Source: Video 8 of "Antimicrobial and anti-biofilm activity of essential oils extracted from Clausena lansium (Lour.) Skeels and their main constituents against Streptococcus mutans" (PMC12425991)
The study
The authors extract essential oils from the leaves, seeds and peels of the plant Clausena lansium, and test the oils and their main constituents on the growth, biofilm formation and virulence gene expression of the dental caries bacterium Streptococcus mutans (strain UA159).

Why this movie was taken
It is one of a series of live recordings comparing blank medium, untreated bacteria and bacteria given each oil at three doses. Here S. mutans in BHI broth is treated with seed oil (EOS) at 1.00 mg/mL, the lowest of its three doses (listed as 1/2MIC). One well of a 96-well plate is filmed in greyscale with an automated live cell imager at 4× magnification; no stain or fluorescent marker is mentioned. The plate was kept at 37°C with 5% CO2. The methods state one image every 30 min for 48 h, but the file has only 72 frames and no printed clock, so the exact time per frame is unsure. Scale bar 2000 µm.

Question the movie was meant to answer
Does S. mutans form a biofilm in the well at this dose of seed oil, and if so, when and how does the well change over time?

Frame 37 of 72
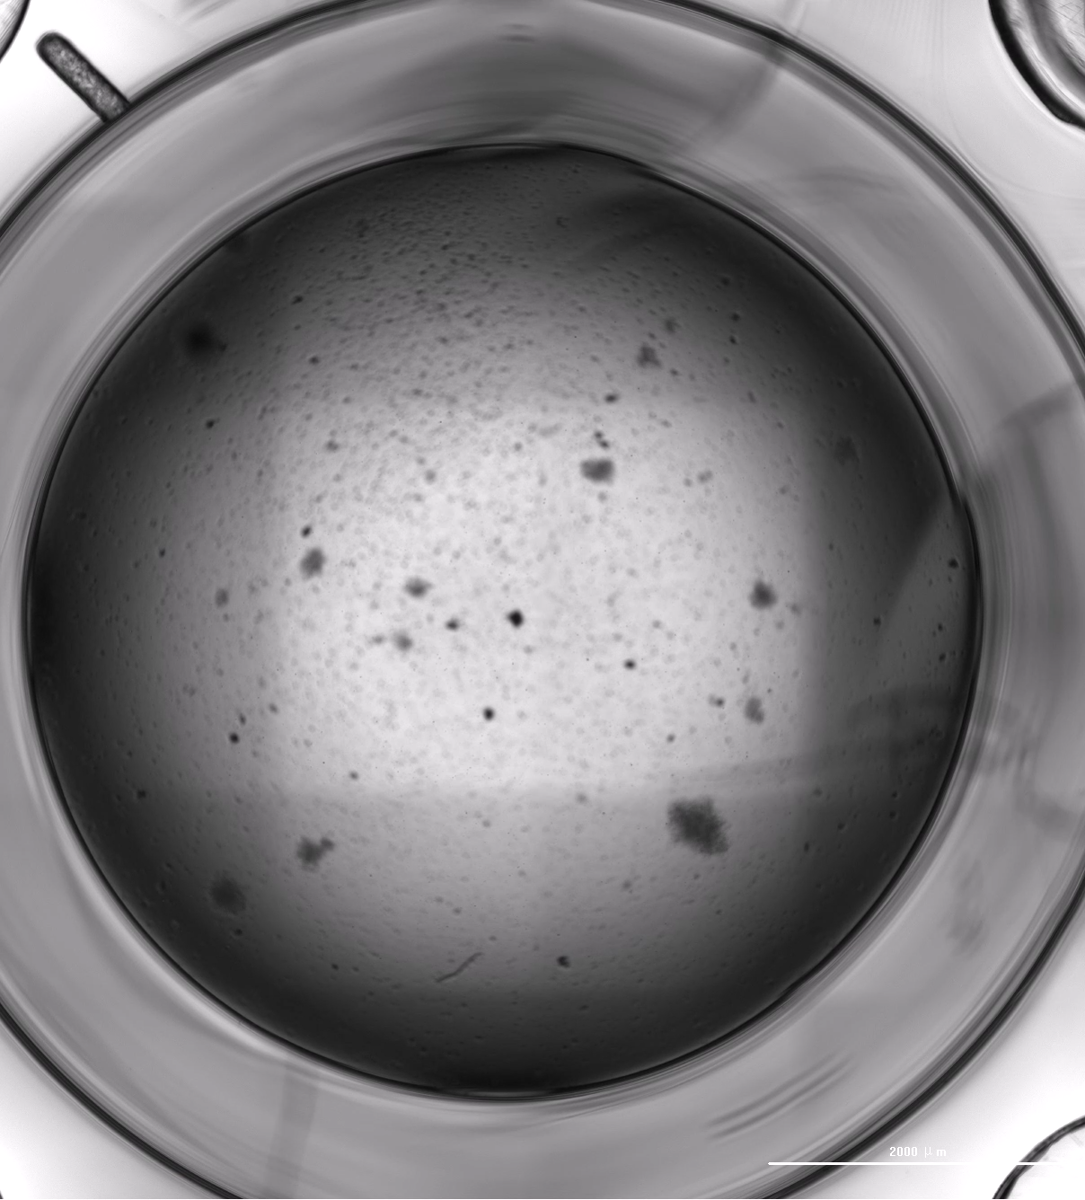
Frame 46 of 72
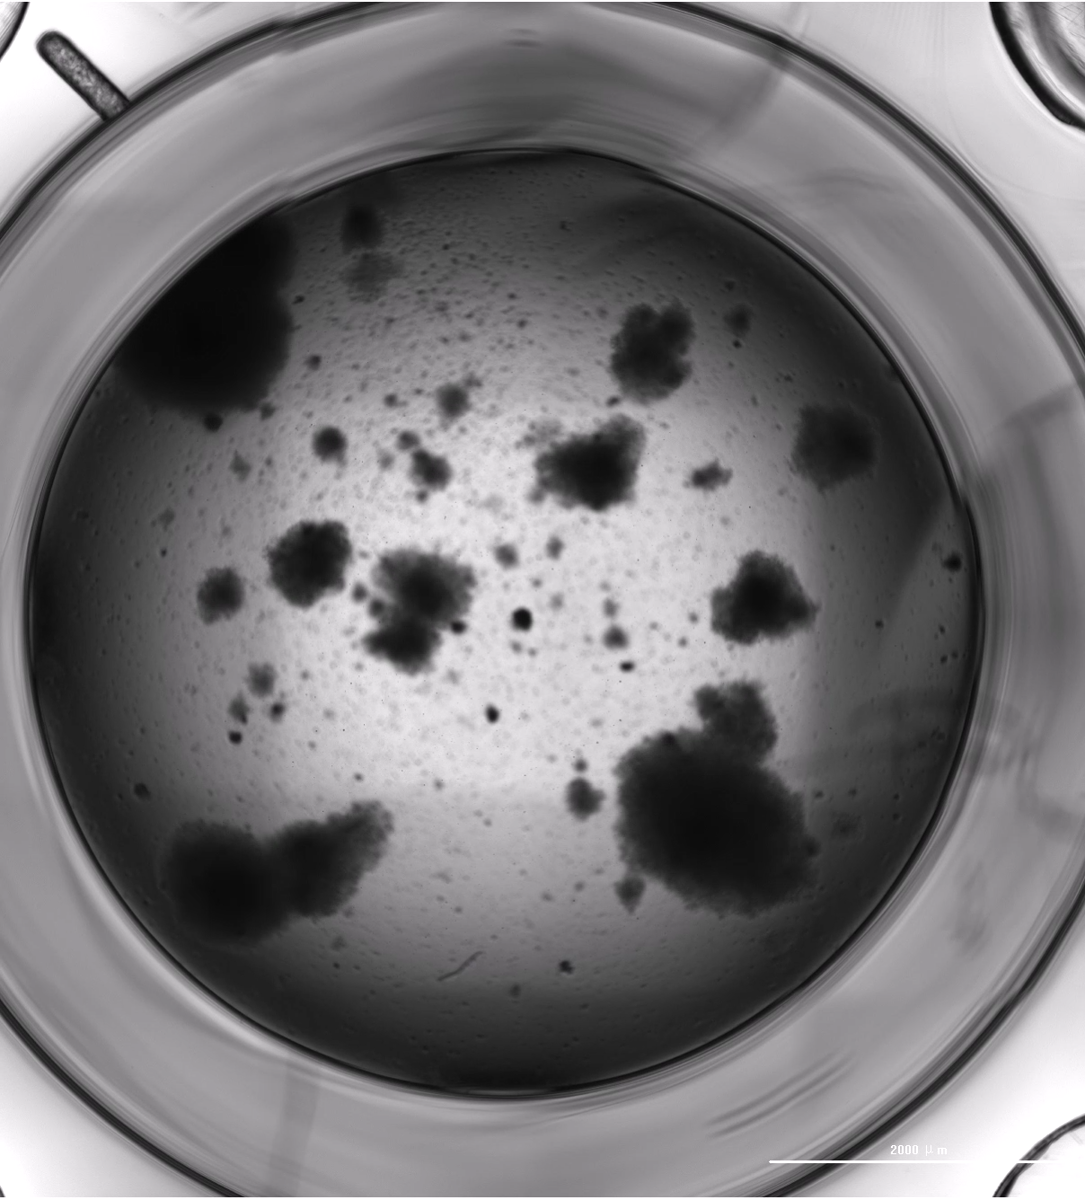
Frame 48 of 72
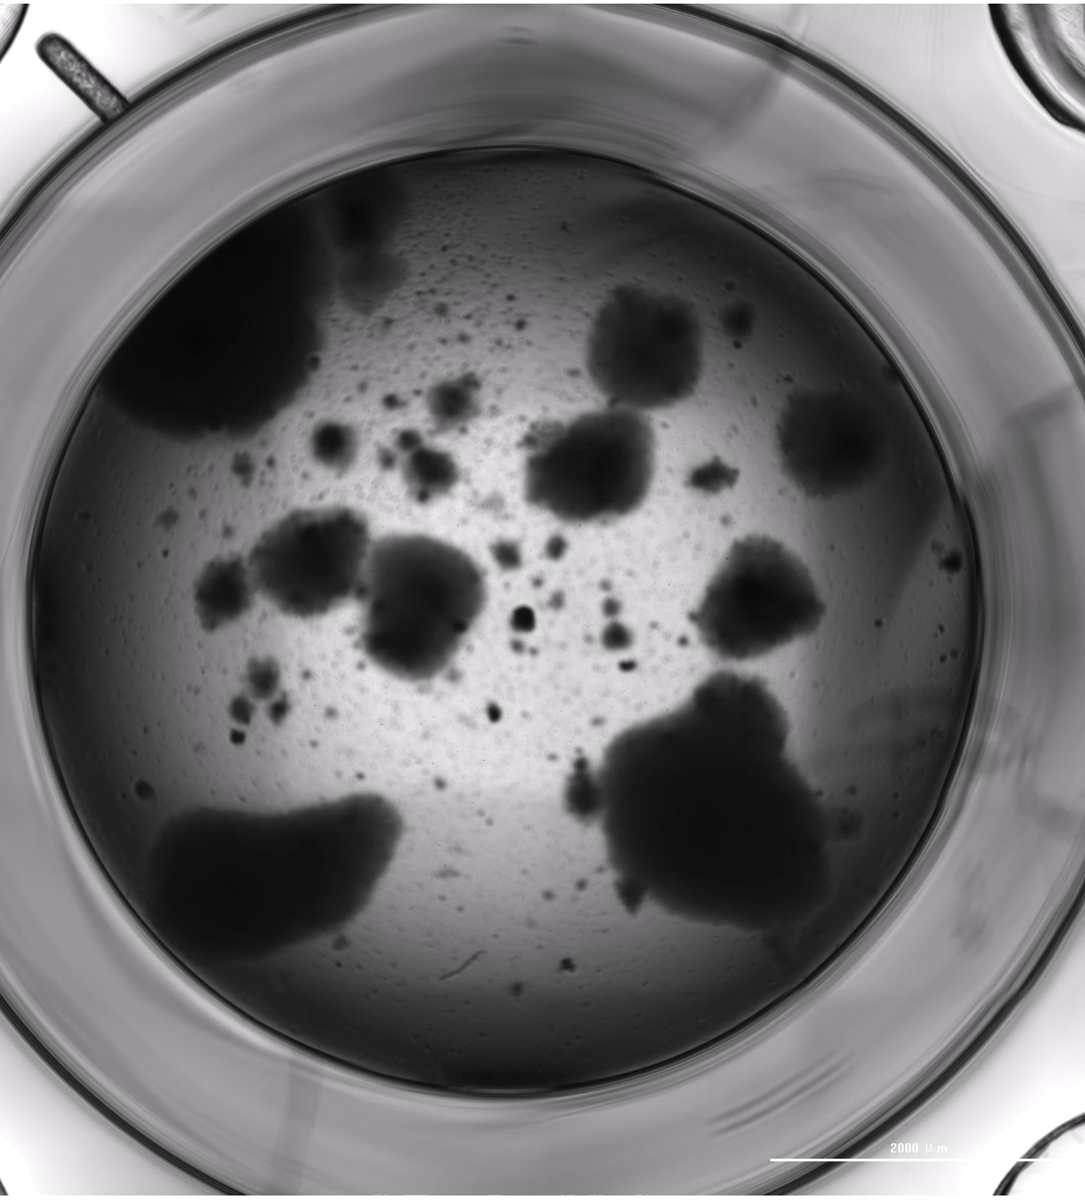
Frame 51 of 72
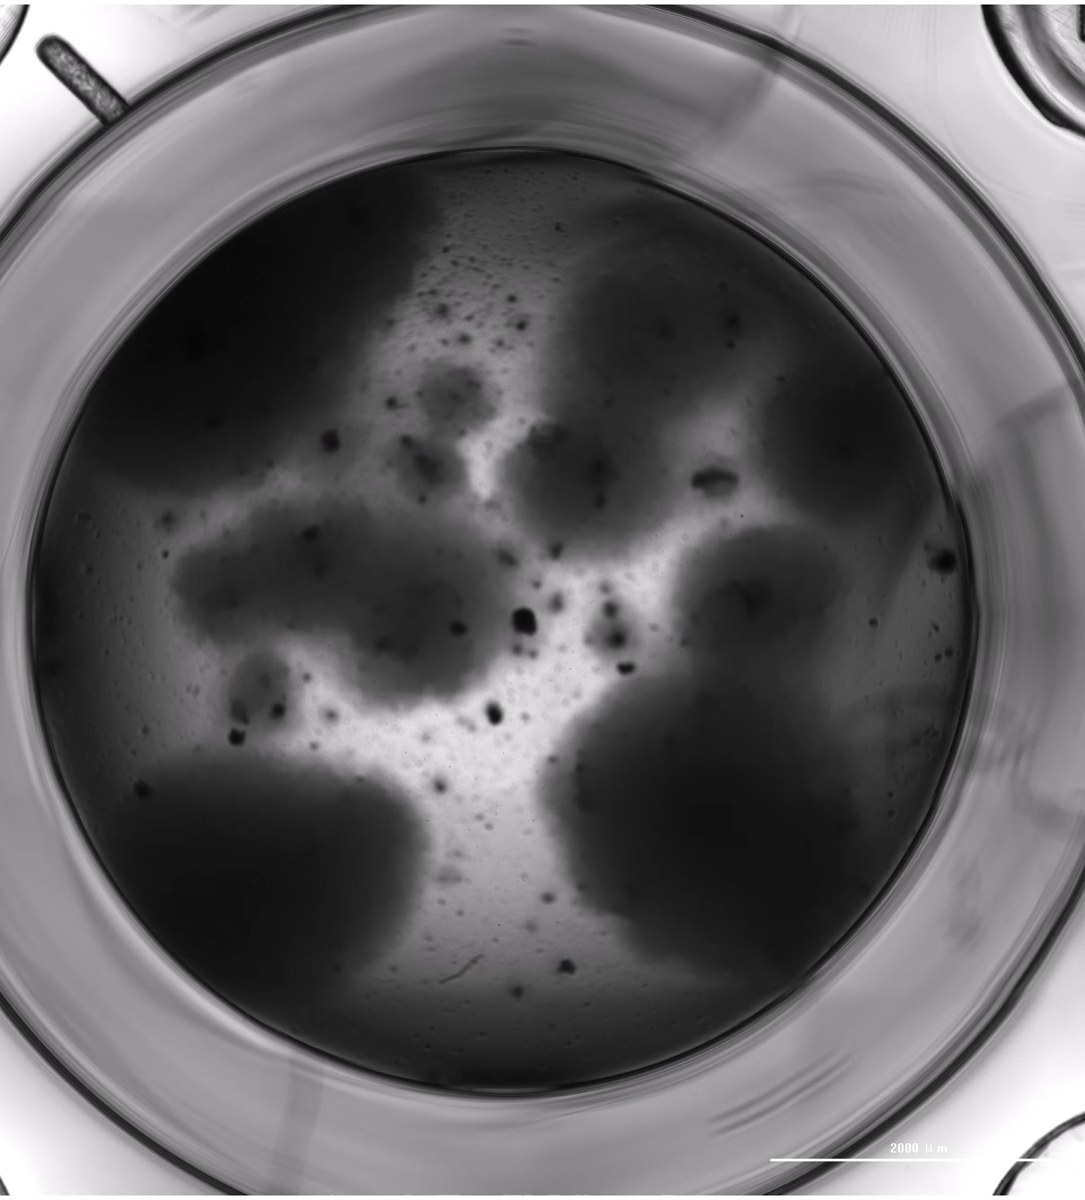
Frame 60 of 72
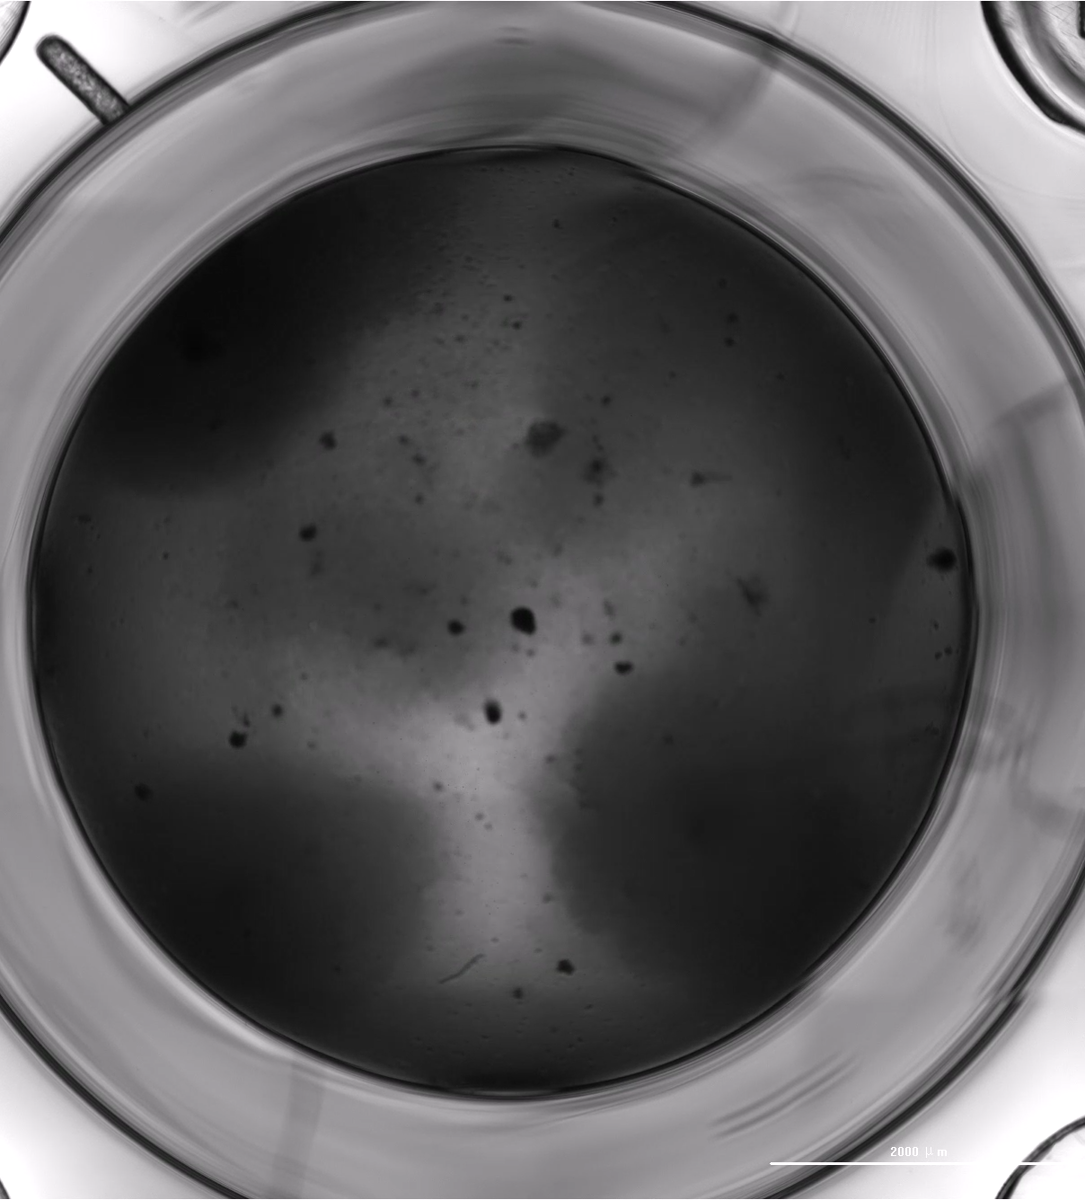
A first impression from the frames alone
Colonies of very different size change together from ragged and lobed to smooth and soft-edged. At frames 45-46 nearly every aggregate has a crisp, granular, lobed rim. By frames 48-49 colonies from about 0.2 mm to over 1.3 mm wide have rounded, soft rims, and small clumps wear pale halos around dark centres. A size limit or exhaustion inside each colony should affect the largest first. Near-synchrony points to a cue shared through the broth, such as falling pH, sugar depletion, a diffusible signal, or oil falling below a level that kept cells clumped. Cells may switch from staying joined to separating after division. The notes describe smoothing, but not its synchrony across sizes.

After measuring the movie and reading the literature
Ragged bacterial clumps loosen within few frames
In one well of tooth-decay bacteria given a low dose of plant oil, 15 of 16 tracked clumps turned more transparent and spread as soft clouds within about five frames, in most cases the larger before the smaller, while two very compact specks did not loosen.

Under its lowest dose of seed oil, S. mutans grows in this well as isolated dark clumps, not the even cloud of the untreated well. Between frames 45 and 51 the clumps change: large and mid-sized ones lose their granular lobed rims, and small ones gain pale halos. Cores became more transparent in 15 of 16 tracked colonies, and texture fell to about half in 10 of 10 measured. Focus is not the cause: a compact disc and a scratch stay sharp.

Two parts of the first reader's claim weaken. 'Ragged to smooth' at every size is not shown: rim roughness fell in 7 of 16 colonies and rose in 9, because clumps merge and small ones were never very rough. 'Together' is too strong. Cores are darkest at frame 46 in two of the largest colonies, 47-48 in six mid-sized ones and 48-50 in seven small ones. This meets the reader's refutation test, but not cleanly. Edge widening runs weakly the other way, the upper-left giant in the dark rim never brightens by frame 52, texture loss in the largest may partly be thickening, and size is confounded with distance from the giants. Both compact discs stay unchanged.

Loosening recurs in 2 of 5 other movies, in neither of them synchronously. In Video 5 one giant smooths late while most neighbours in the same broth stay ragged. In Video 11 halos open about ten frames after growth stops, generally later on the left. Video 10 has not loosened by its end. No single biomass level fits these wells.

The most likely reading is that crowding loosens the clumps, with local conditions making larger ones go first; haze shed by giants is a serious rival. What is seen is thinning, softening and spreading. Cell separation, acid, nutrient loss and oil loss are untested, and there is one well per dose.

The paper reports only delayed biofilm formation. Figure 2 prints the small clumps at 24 h and the hazy well at 48 h, but not the transition, and the one supplement holds only legends. The nearest paper opened shows lactate-triggered synchronous dispersal of Neisseria microcolonies; mycobacterial aggregates also disperse with age. What remains new is a modest S. mutans example of a known kind of event.

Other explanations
1. One cue shared through the broth and acting on all clumps together (first reader), about 15%. For: most change within about 5 frames over an 8-fold range of radius; edge widening is not large-first. Against: core order by size in 15 colonies, 1 giant smoothing among ragged neighbours in Video 5, sideways-graded loss in Video 11, 2 of 2 discs unchanged.
2. Purely local size or thickness limit, about 12%. For: core order by size; Video 5 giant. Against: clumps of 12-24 px change only 2-4 frames after one of 96 px; larger clumps in Video 5 stay ragged; upper-left giant does not brighten.
3. Haze of cells shed by giants spreads over and around neighbours, leaving dark cores, about 20%. For: distance also orders onset (rho -0.82); pale halos round persistent cores; disc 1's edge blurs when haze meets it. Against: added haze alone should not make cores more transparent, but stray light could.
4. Oil lost by evaporation: cannot be tested; could underlie any of the above.
5. Focus, shift or repeated frames: under 3%.

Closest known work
Nearest paper opened: PMC5383330 (passages read). Neisseria meningitidis microcolonies disperse rapidly and synchronously in live imaging when host-cell lactate accumulates. Same: many clumps disperse in a short window under a soluble cue. Differs: organism, added cue, minutes. Left as new here: only that S. mutans clumps in one oil-treated well loosen over about five frames, mostly in size order by core brightness.
PMC13393426 (passages read): Mycobacterium smegmatis aggregates eventually disperse in longer culture and respond to carbon and nitrogen. Same: clump growth, then dispersal. Differs: bulk assay, no per-clump timing.
Not opened, abstract openings only: PMC8445170 (lactate-induced dispersal depends on bacterial concentration); PMC8397785 (Caulobacter colonial versus solitary growth); PMC4339706 and PMC9942419 (essential oils on S. mutans). Six searches.

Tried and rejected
First ray analysis used centres about 37 px too low and was discarded, then redone. Contour roughness fell in 7 of 16 and rose in 9 of 16, so it does not confirm smoothing in small clumps. Well-wide texture hardly moved. Edge widening contradicts the size order. A common biomass threshold did not fit. Size and distance could not be separated. Focus, drift and repeated frames were tested and rejected as causes. No tool calls remained for recomputing the correlation with the upper-left giant included.

